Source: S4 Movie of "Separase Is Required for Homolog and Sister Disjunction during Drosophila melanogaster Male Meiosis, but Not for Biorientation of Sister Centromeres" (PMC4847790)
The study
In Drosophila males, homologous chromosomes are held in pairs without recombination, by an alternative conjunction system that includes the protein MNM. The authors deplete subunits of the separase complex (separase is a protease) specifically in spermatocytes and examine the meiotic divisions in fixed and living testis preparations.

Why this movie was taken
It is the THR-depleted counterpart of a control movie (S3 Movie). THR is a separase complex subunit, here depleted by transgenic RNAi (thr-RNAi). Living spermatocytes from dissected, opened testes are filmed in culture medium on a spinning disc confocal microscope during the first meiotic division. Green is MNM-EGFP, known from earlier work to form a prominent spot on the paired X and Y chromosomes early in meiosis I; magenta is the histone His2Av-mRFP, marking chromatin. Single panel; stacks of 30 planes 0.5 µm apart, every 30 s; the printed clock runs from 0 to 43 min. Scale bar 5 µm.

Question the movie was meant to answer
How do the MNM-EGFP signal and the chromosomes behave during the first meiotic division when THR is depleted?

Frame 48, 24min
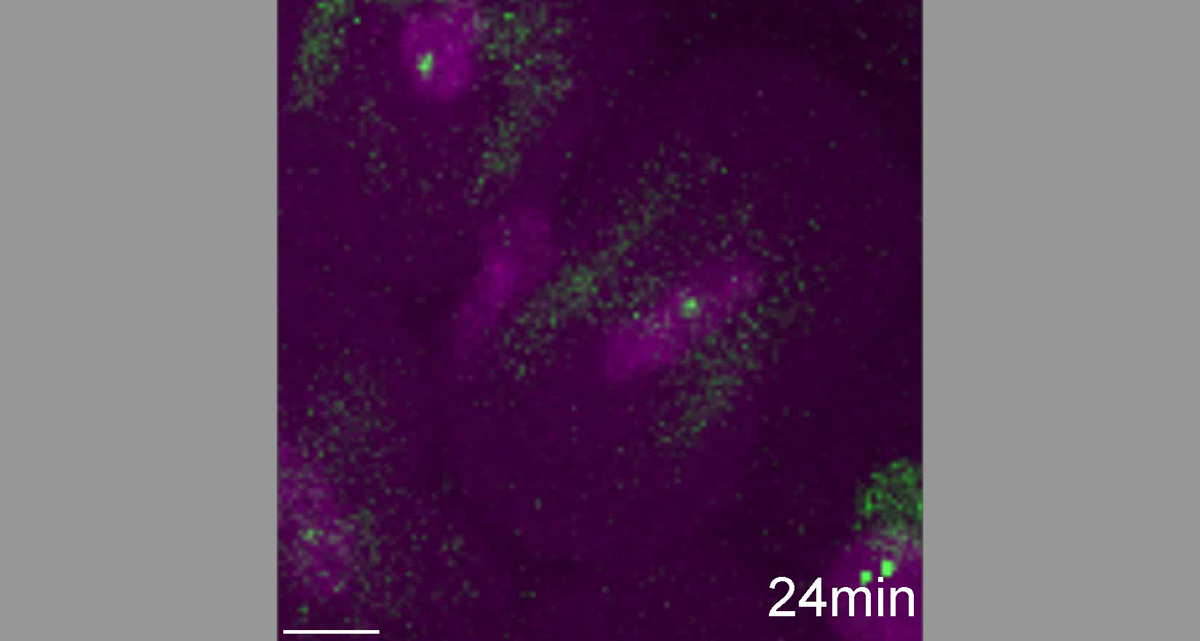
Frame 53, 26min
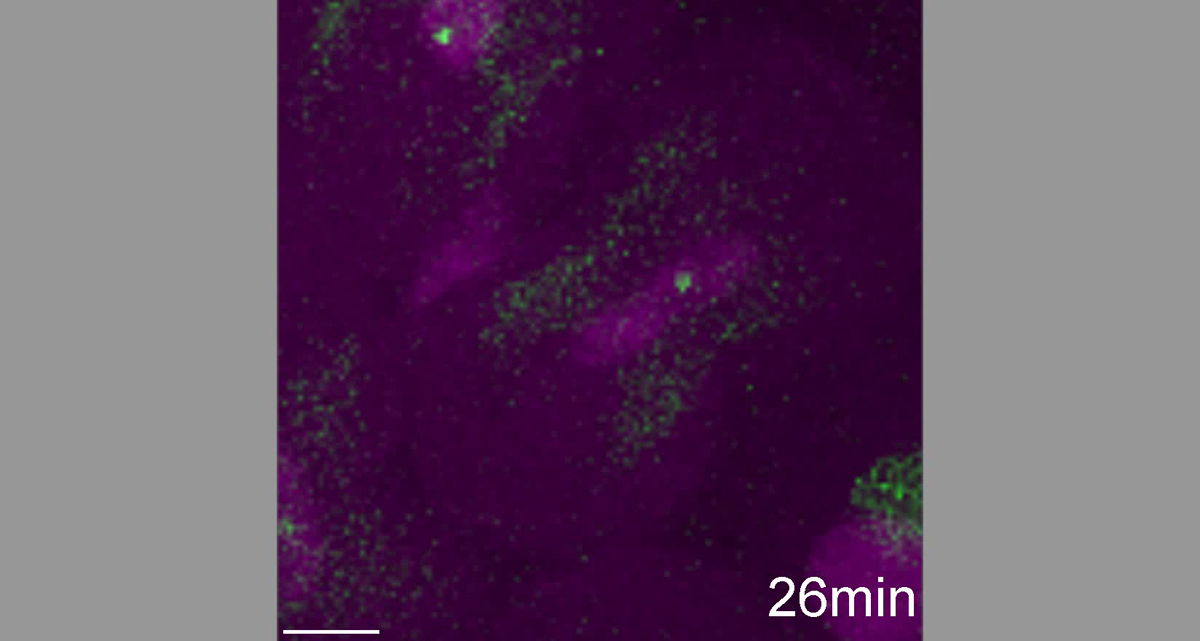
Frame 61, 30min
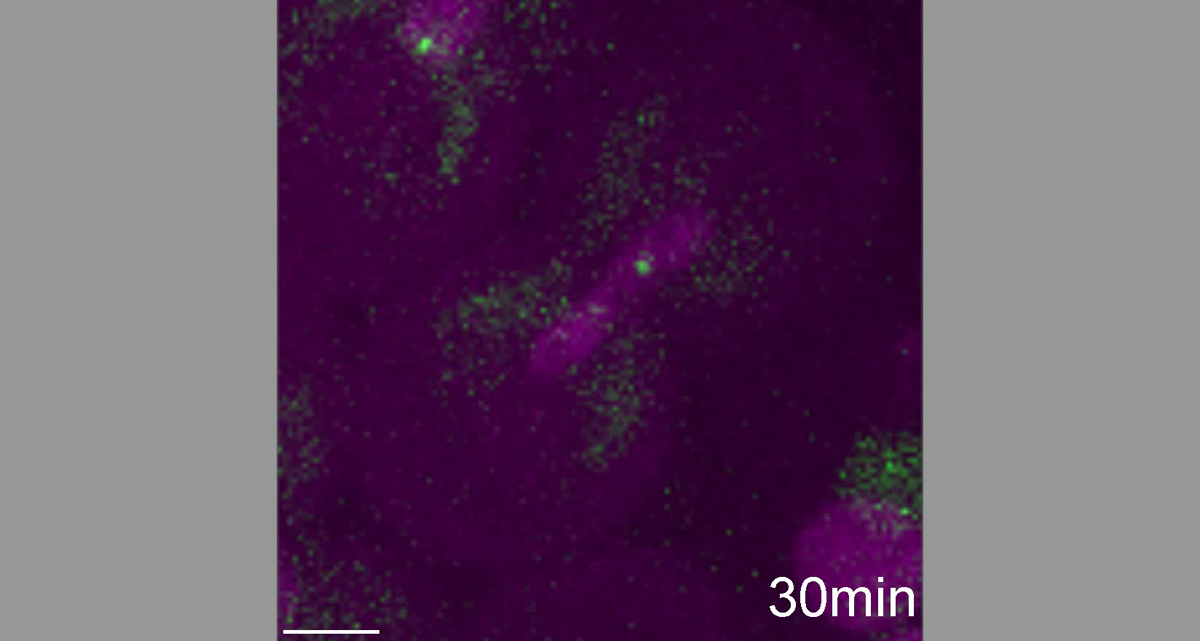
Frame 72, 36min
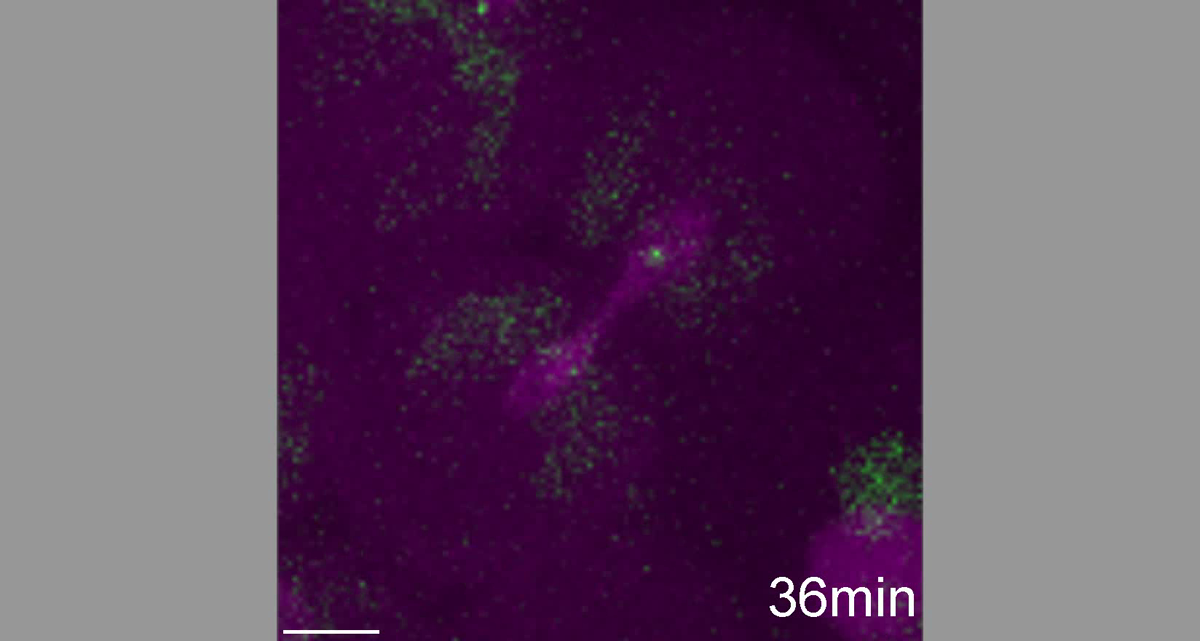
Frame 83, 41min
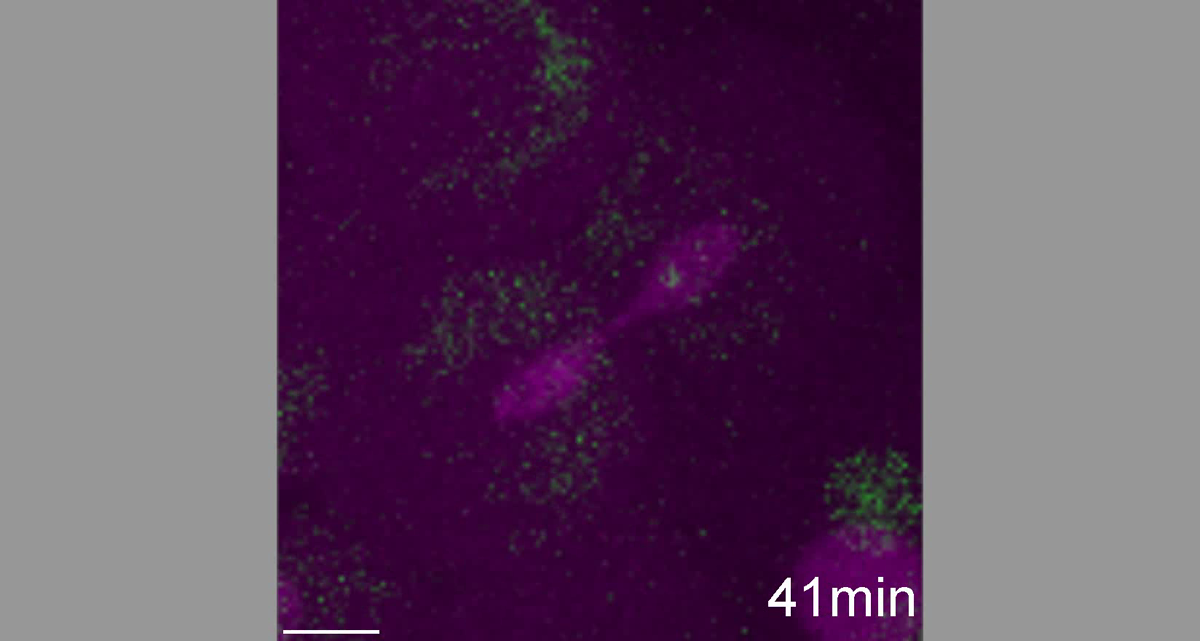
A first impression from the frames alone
The MNM-marked site leaves the middle and goes with one chromatin mass, while the bridge has no visible MNM spot. MNM lies near the middle of the stretching mass at about 21 min, about 2 µm from the waist at 30 min and about 4 µm from the thinnest point at 36-43 min, always as one group. If MNM marks the X-Y pairing site, X and Y may be going to one pole still conjoined, and the visible bridge need not be held at that site. Weak autosomal conjunction, uncut cohesin or tangled DNA are candidate linkages. The inference rests on one cell.

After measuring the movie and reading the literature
X–Y pairing spot leaves the chromosome bridge
In one fly sperm-forming cell with crippled separase, the spot marking the X–Y pairing site moved into one half of the stretched chromosome mass, away from the connecting bridge; the source paper's figures already show such cells, and its genetics explains the bridges by chromosome pairs that stay stuck together.

Untested first: nothing in this movie says which chromosomes are where. No X, Y or autosome label is present, and only one cell (1 of 1) can be followed to a bridge.

In Drosophila males, X and Y are joined at a site crowded with the conjunction protein MNM. In the control movie the green spot vanishes in early anaphase and two clean chromosome sets part. In the THR-depleted cell the spot persists and the chromatin stretches into two lobes joined by a thread.

The reader's description holds. From 20 to 43 min the chromatin lengthens from 6.9 to 15.4 µm. The spot stays about 3.5 µm from the upper-right tip while its distance to the other tip grows from 3.4 to 11.6 µm; it lies 2.2 µm from the waist at frame 60 and 4.4 µm (median) in frames 72-86. Changing the mask threshold does not alter this. The bridge has no comparable spot: a pasted half-strength copy is recovered in 95% of frames, a 0.3-strength copy in only 58%. The spot loses 48% of its green while red does not fall; bleaching and protein loss cannot be told apart.

So the strongly marked pairing site was not at the pinch, and the bridge need not be held there. Whether X and Y both went up is close to a coin toss. The paper's FISH on thr-RNAi telophases gives 38% bridged with X and Y unsegregated and 32% bridged with X and Y opposite, n=63. A pairing site in one lobe fits either.

The linkage question is largely settled in the paper. Bridges occur in 86% of THR-depleted telophases, 0% without MNM or SNM, 25% in tef mutants, where only X-Y is conjoined, and 94% without SOLO. Persistent conjunction is needed; uncut cohesin or plain tangling is not the main cause. The authors state that all bivalents form bridges. A later paper cautions against an autosome-only bridge: with partly uncleavable UNO, X-Y fails while large autosomes usually separate.

The picture is also in print. Fig 2A has a fixed cell with the spot inside one lobe, and Fig 2B is probably this cell. S10 Fig has a similar case; S4 Fig, with other subunits depleted, has spots at the neck or on the bridge. The text's 'associated with the bridge (94%)' does not separate lobe from neck.

What remains new is one cell's distance time course, which is descriptive and of low interest without FISH.

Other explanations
1. X and Y to opposite sides, pairing site in one lobe, a sex-chromosome arm crossing the bridge: about 45%. For: 32% of thr-RNAi telophases are bridged with X opposite Y (n=63); in tef mutants, where only X-Y can bridge, the shown cell has X and Y apart along the bridge and another has SNM to one side of the stretched mass. Against: nothing in this movie.

2. Uncut cohesin as main meiosis I linkage: below 5%. Bridges vanish without MNM or SNM, but stay at 94% (n=127) in thr-RNAi solo, and vanish again in thr-RNAi mnm solo (0%, n=173). Limit: solo removes one cohesin-related protein, not all cohesin.

3. Tangled DNA independent of conjunction: below 5%, by the same suppression. Tangling that depends on conjunction is not excluded.

4. Projection, focus or threshold artefact: below 5%. Steady over 47 frames and three thresholds; a spot on the bridge could not project into the lobe.

5. Weak MNM on the bridge below detection: compatible with the best account and untested. Sensitivity ends near 0.3-0.5 of the spot; weak autosomal MNM/SNM spots are known.

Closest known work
Nearest: PMC4847790 (opened, source). Same genotype and marker; off-neck spot (Fig 2A, 2B) and bridged XXYY (S6 Fig) shown. Left as new: only the time course of distances in one cell.

PMC7529252 (opened by passages): after THR depletion a single UNO-EGFP dot remains through interkinesis and the massive bridge is often cut by cytokinesis. Same outcome, different reporter, no distance to waist in the passages read. It also reports that with uncleavable UNO over wild-type uno, X-Y consistently fails while large autosomes usually separate. That speaks against autosomes being the usual last link.

PMC7529219 (opened by search words): only its reference list was returned; no comparable measurement seen.

PMC9767379, PMC9612826, PMC6538143, PMC9359577: not opened; search openings only.

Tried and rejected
First tracking lost the lower mass after about frame 79, when the mask split in two; replaced by a check, which keeps both. Automatic waists before about frame 51 rejected. High 'bridge' green in frames 40-54 is the spot itself in the search window. Maximum green in the lower half is not taken as MNM, since diffuse speckle overlaps it. The 'top-left spot' values after frame 41 in a check are a different object (constant 151); by eye that spot leaves at about frame 66. The left-hand magenta object was masked out. A bleaching correction using red was rejected, because red rises as green falls and the fluorophores differ.

